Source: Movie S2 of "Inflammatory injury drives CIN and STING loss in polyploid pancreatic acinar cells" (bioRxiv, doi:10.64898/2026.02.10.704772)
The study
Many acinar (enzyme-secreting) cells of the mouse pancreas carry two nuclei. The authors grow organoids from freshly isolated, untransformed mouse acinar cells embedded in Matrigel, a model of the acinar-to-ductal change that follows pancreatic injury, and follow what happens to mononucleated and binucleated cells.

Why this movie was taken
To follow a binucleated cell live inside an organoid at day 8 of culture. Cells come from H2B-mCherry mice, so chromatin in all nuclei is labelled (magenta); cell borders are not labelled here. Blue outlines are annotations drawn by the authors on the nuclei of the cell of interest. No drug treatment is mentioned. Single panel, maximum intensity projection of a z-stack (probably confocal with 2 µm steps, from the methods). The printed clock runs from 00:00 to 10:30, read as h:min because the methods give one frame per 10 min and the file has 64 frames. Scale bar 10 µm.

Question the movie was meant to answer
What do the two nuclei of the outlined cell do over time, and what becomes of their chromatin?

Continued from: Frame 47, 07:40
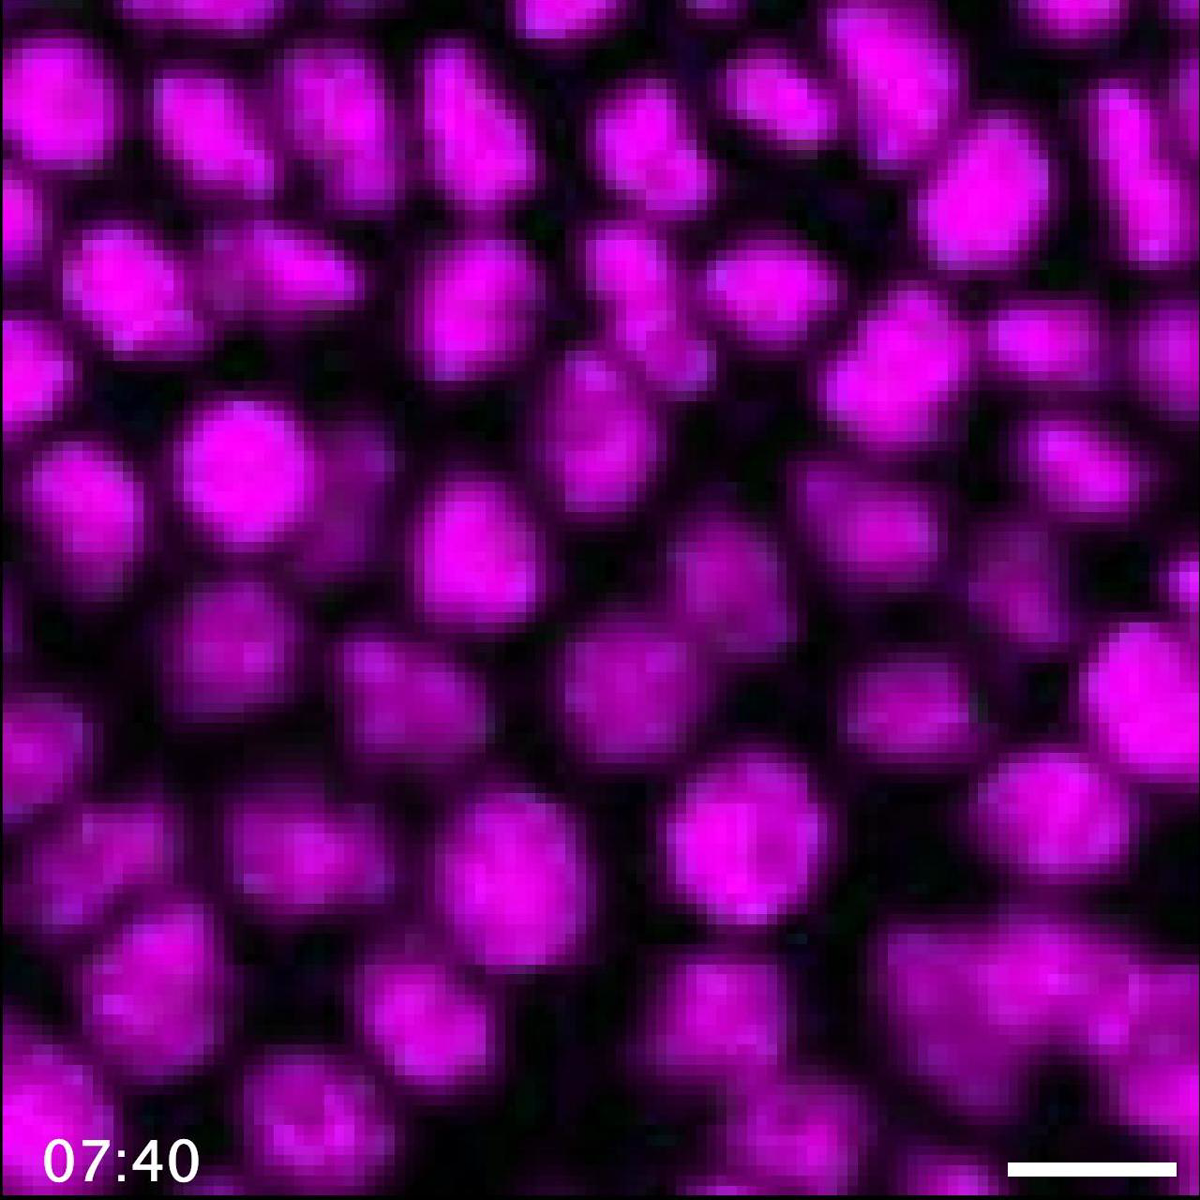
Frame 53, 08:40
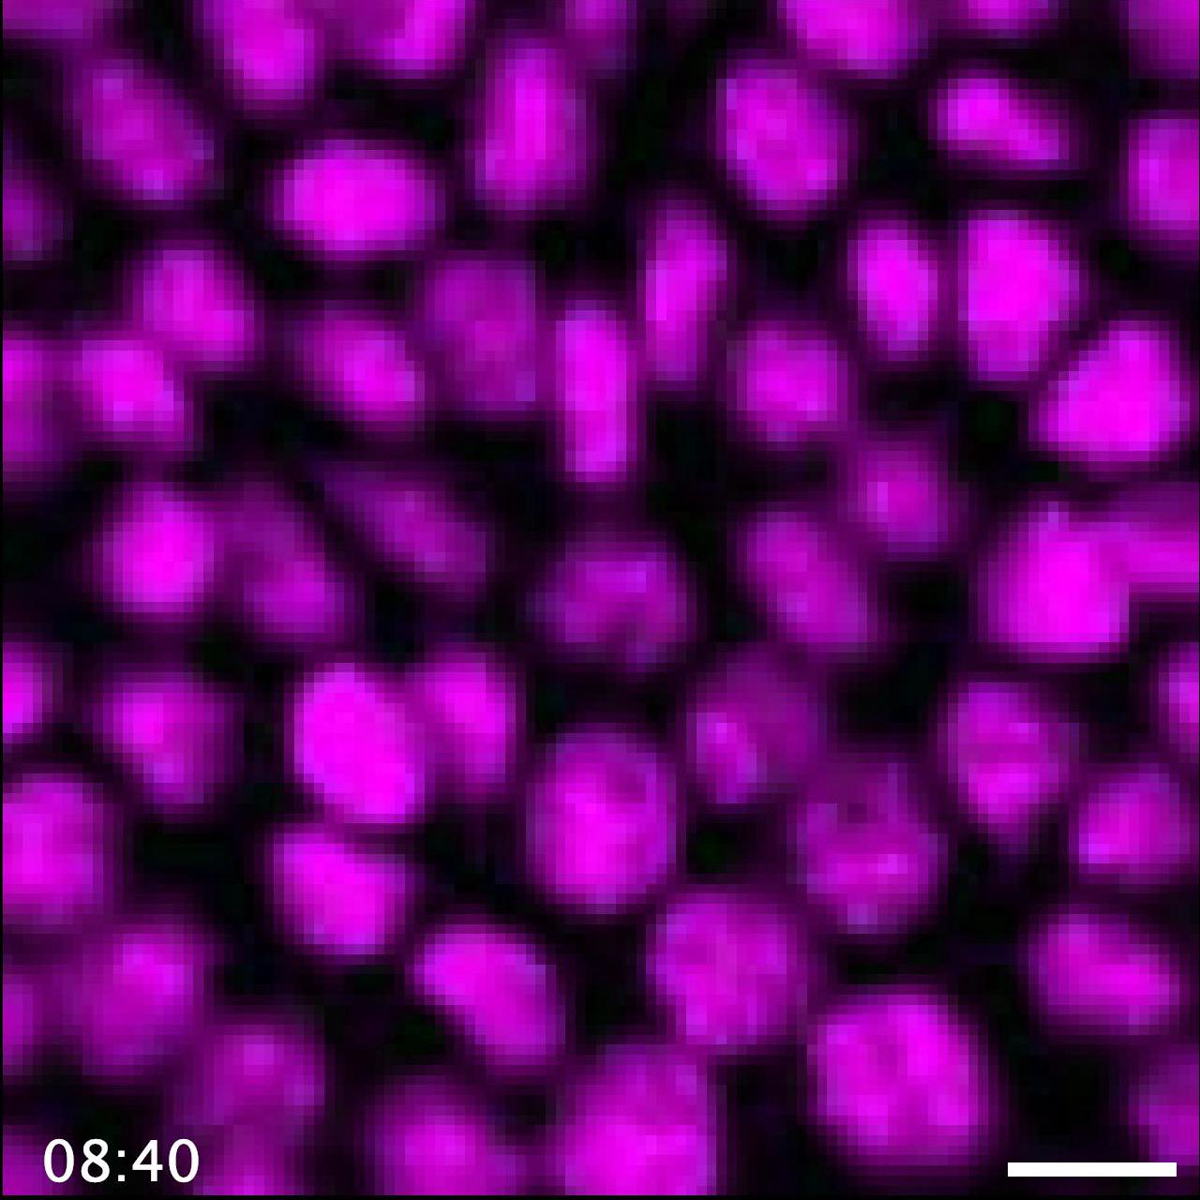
The organoid's cells pass an hour without a clear mitosis, following two divisions completed between 06:50 and 07:40. The large, bright, rounded nuclei present at 07:40 can be followed throughout. They keep a mottled H2B-mCherry pattern, and the roundest is still about 10 µm across, so the suggestion that one was approaching mitosis is weakened. They could be in G1, S or G2, which H2B alone cannot distinguish.

Two narrow, bright nuclei now lie side by side, the slimmer about 11 by 5 µm. They resemble a metaphase plate or new daughters, but both trace back as separate, elongated neighbours for the whole hour. Mitotic figures here changed within 10-20 minutes, so gradual tilting or squeezing in a crowded epithelium fits better.

Several adjacent nuclei dim and change outline without fragmenting, probably because the organoid is rotating them out of the imaged depth. It drifts about 17 µm, largely in formation, and the binucleated cell's progeny cannot be re-identified.

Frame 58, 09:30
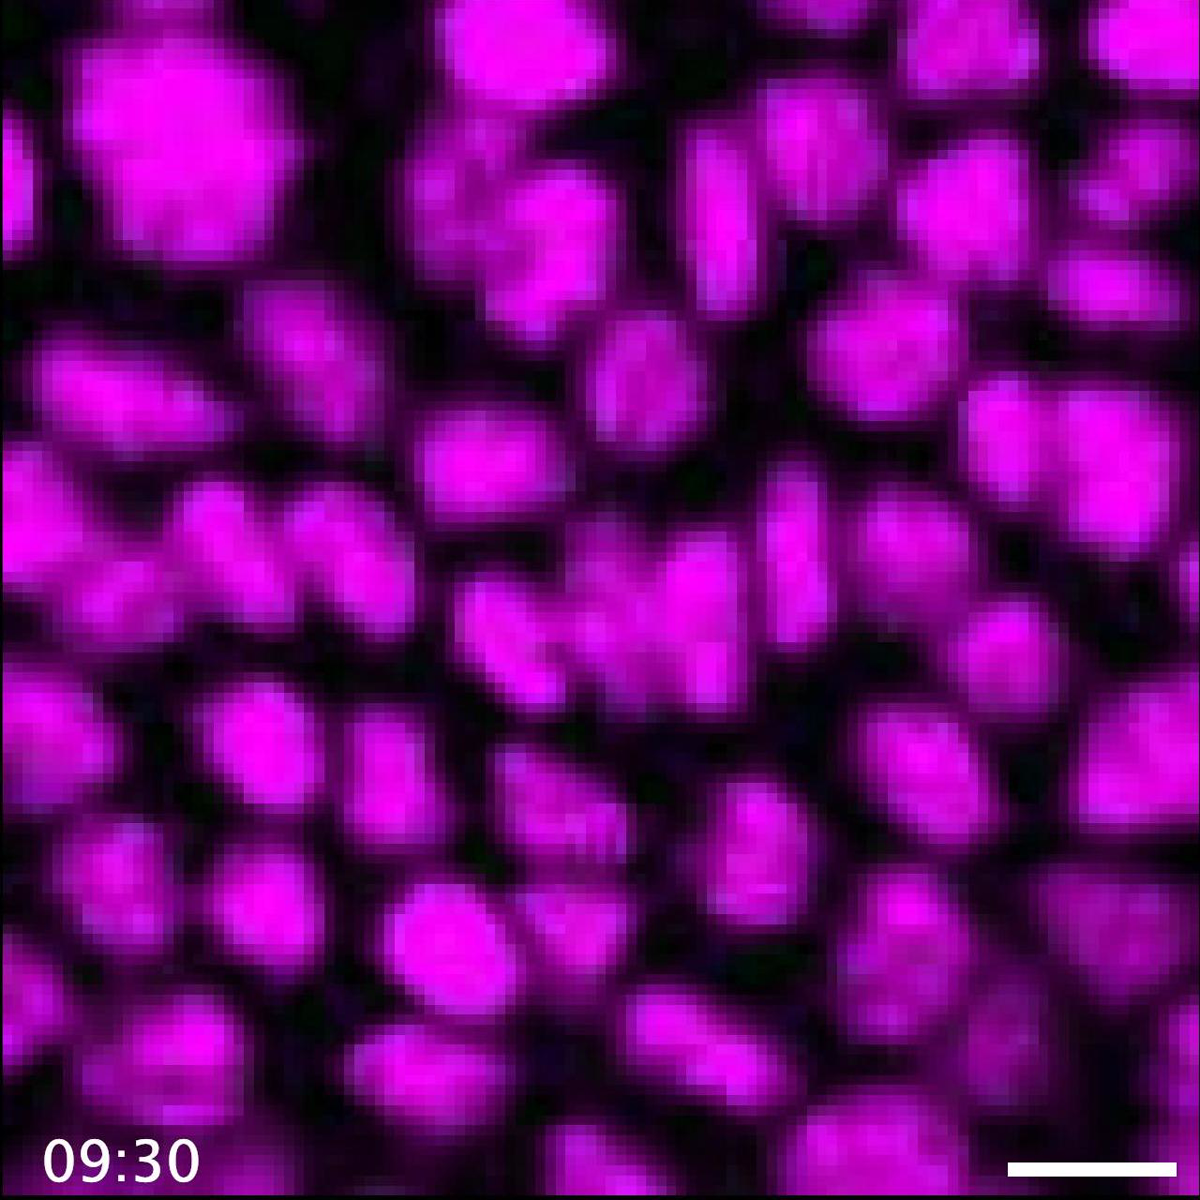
A large, round neighbour of the lost binucleated cell has probably entered mitosis. Its nucleus is mottled and about 10 µm across at 09:10, shrinks around a dark gap by 09:20, and by 09:30 is a bright H2B-mCherry bar about 11 by 5 µm. Prometaphase followed by a plate seen edge-on fits this, but tilt remains possible because no sets have separated. The nucleus can be followed back to 08:40 as a single, rounded interphase nucleus. It is not the bright, round one I considered earlier, which drifts out of view around 09:00 without condensing.

A much larger nucleus drifts in from 09:00, about 13 µm across against 7-10 µm for most. It may be polyploid, which in other tissues can follow when a binucleated cell gathers both genomes on one plate, but replicated DNA or stacked nuclei would look similar.

Beside it, two nuclei appear to merge around 09:10, then are distinguishable again by 09:30 without clear condensation, so overlap explains them better than fusion or mitosis. The two narrow nuclei persist unseparated, further supporting interphase. The organoid drifts about 15 µm.

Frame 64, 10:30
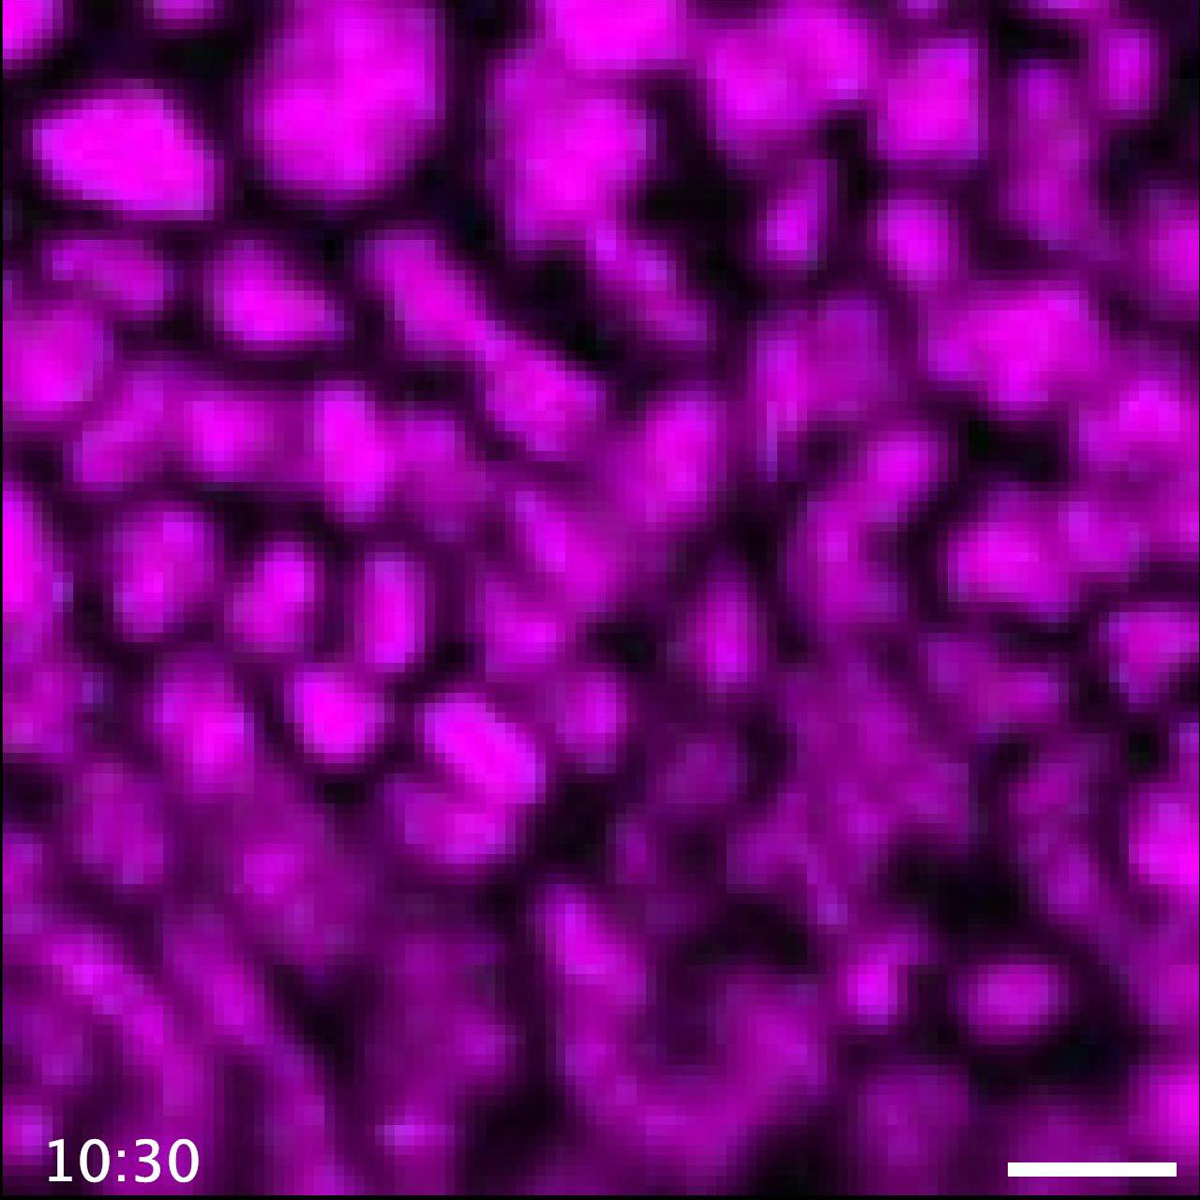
Two neighbours of the lost binucleated cell complete two-way divisions. The bar seen at 09:30 is replaced by 09:40 with two roughly parallel H2B-mCherry sets, about 11 µm apart across its former position. This confirms that it was a metaphase plate rather than a tilted nucleus. A second, rounded nucleus becomes a narrow bar by 09:50 and two sets about 10 µm apart by 10:00, as expected when sister cohesion is lost on a bipolar spindle. By 10:30 its likely daughters are small ovals about 7 µm apart, perhaps drawing together after mitosis or rotating in projection. A third cell, entering at the field edge, probably divides too: a two-part bright mass at 10:00 gives way to two compact sets about 9 µm apart at 10:10, but no plate was seen first.

The organoid's motion changes as well. Its long, steady drift stops at about 09:50 and then reverses, faster on one side of the field than the other, so the nuclei crowd together. From 10:00 many blur and overlap. The wall may be tilting, folding or contracting so that more layers project together; the movie cannot say which. This hides the first pair's outcome. The very large nucleus stays rounded and undivided, and the narrow nuclei still do not separate.

The movie ends with the binucleated cell's one visible division, in which two nuclei became three; its cytokinesis and its progeny's long-term fate remain unknown.

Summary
In these organoids, acinar cells, which rarely divide in the healthy adult, are cycling. The outlined cell's two nuclei look interphase until 01:10. H2B-mCherry clumps in one by 01:20 and in both by 01:30, and forms one mass by 01:40, consistent with both nuclei responding to mitotic kinases in one shared cytoplasm. An irregular bar with lobes at 01:50 becomes three chromatin sets at 02:00, which spread to about 13 µm apart by 02:10. A shared tripolar spindle, perhaps built on extra centrosomes, would explain this. Spindle and centrosomes are unlabelled here, but a tubulin movie from the same study (Movie S5) shows a three-armed spindle in a binucleated cell. From 02:20 to about 03:00 the sets expand into three separate interphase-like nuclei, probably as chromatin decondenses and envelopes re-form. Two of them then draw together until they touch at 03:20, without fusing. Organoid drift or rotation carries two out of view by 03:40 and the last by 04:20.

Neighbours also divide, with two-way separations at 03:50, 04:50 (two adjacent cells), 07:00, 07:30, 09:40 and 10:00, and a probable one at 10:10. Proliferation is therefore not confined to the outlined cell, and no neighbour shows a clear three-way split.

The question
The movie answers partly. The two nuclei enter mitosis almost together (01:20-01:40), their chromatin gathers into one joint mass (01:40-01:50), and it separates into three sets (02:00-02:20) that become three nuclei (02:20-03:10). Two nuclei becoming three is clear if the authors' outlines and the shared cell border are accepted. That the two genomes mixed on one multipolar spindle is an inference. A hidden fourth set, or two adjacent spindles whose inner sets merged, remains possible in a projection. The movie does not show cytokinesis, how many cells resulted, the DNA content of each nucleus, or fate after 04:20.

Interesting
1. Mitosis is quick despite the probable multipolarity. About 20-30 minutes pass from condensed chromatin to three sets, close to the roughly 20 minutes of two neighbours that divided two ways, at 10-minute sampling. The spindle checkpoint may be satisfied without lengthy delay. Confidence is moderate from one cell. Labelling spindles and centrosomes, and timing many mono- and binucleated cells with and without checkpoint inhibition, would test it.

2. One of the three sets is smallest from its first appearance and holds about 20-26% of the trio's H2B-mCherry from 02:00 to 02:50, where equal shares would give 33%. Pairs from neighbours' two-way divisions differ less, from nearly equal to 43:57. It may have received fewer chromosomes; in cultured bronchial cells, a tripolar division of a binucleated cell gave three daughters with different chromosome counts (PMC5355243). Confidence is low to moderate, because projected signal depends on tilt and depth. Volumetric DNA measurement, chromosome FISH or single-cell sequencing of daughters would test it.

3. A nucleus about 13 µm across, in view from 09:00, may be a polyploid one made when a binucleated cell gathers both genomes on a single bipolar spindle. Confidence is low, since replicated DNA or overlap could look alike. The four sets at 04:50 are a caution: three form a triangle, yet tracking assigns them to two adjacent bipolar divisions. Membrane labelling with lineage tracking and ploidy measurement would separate these possibilities.

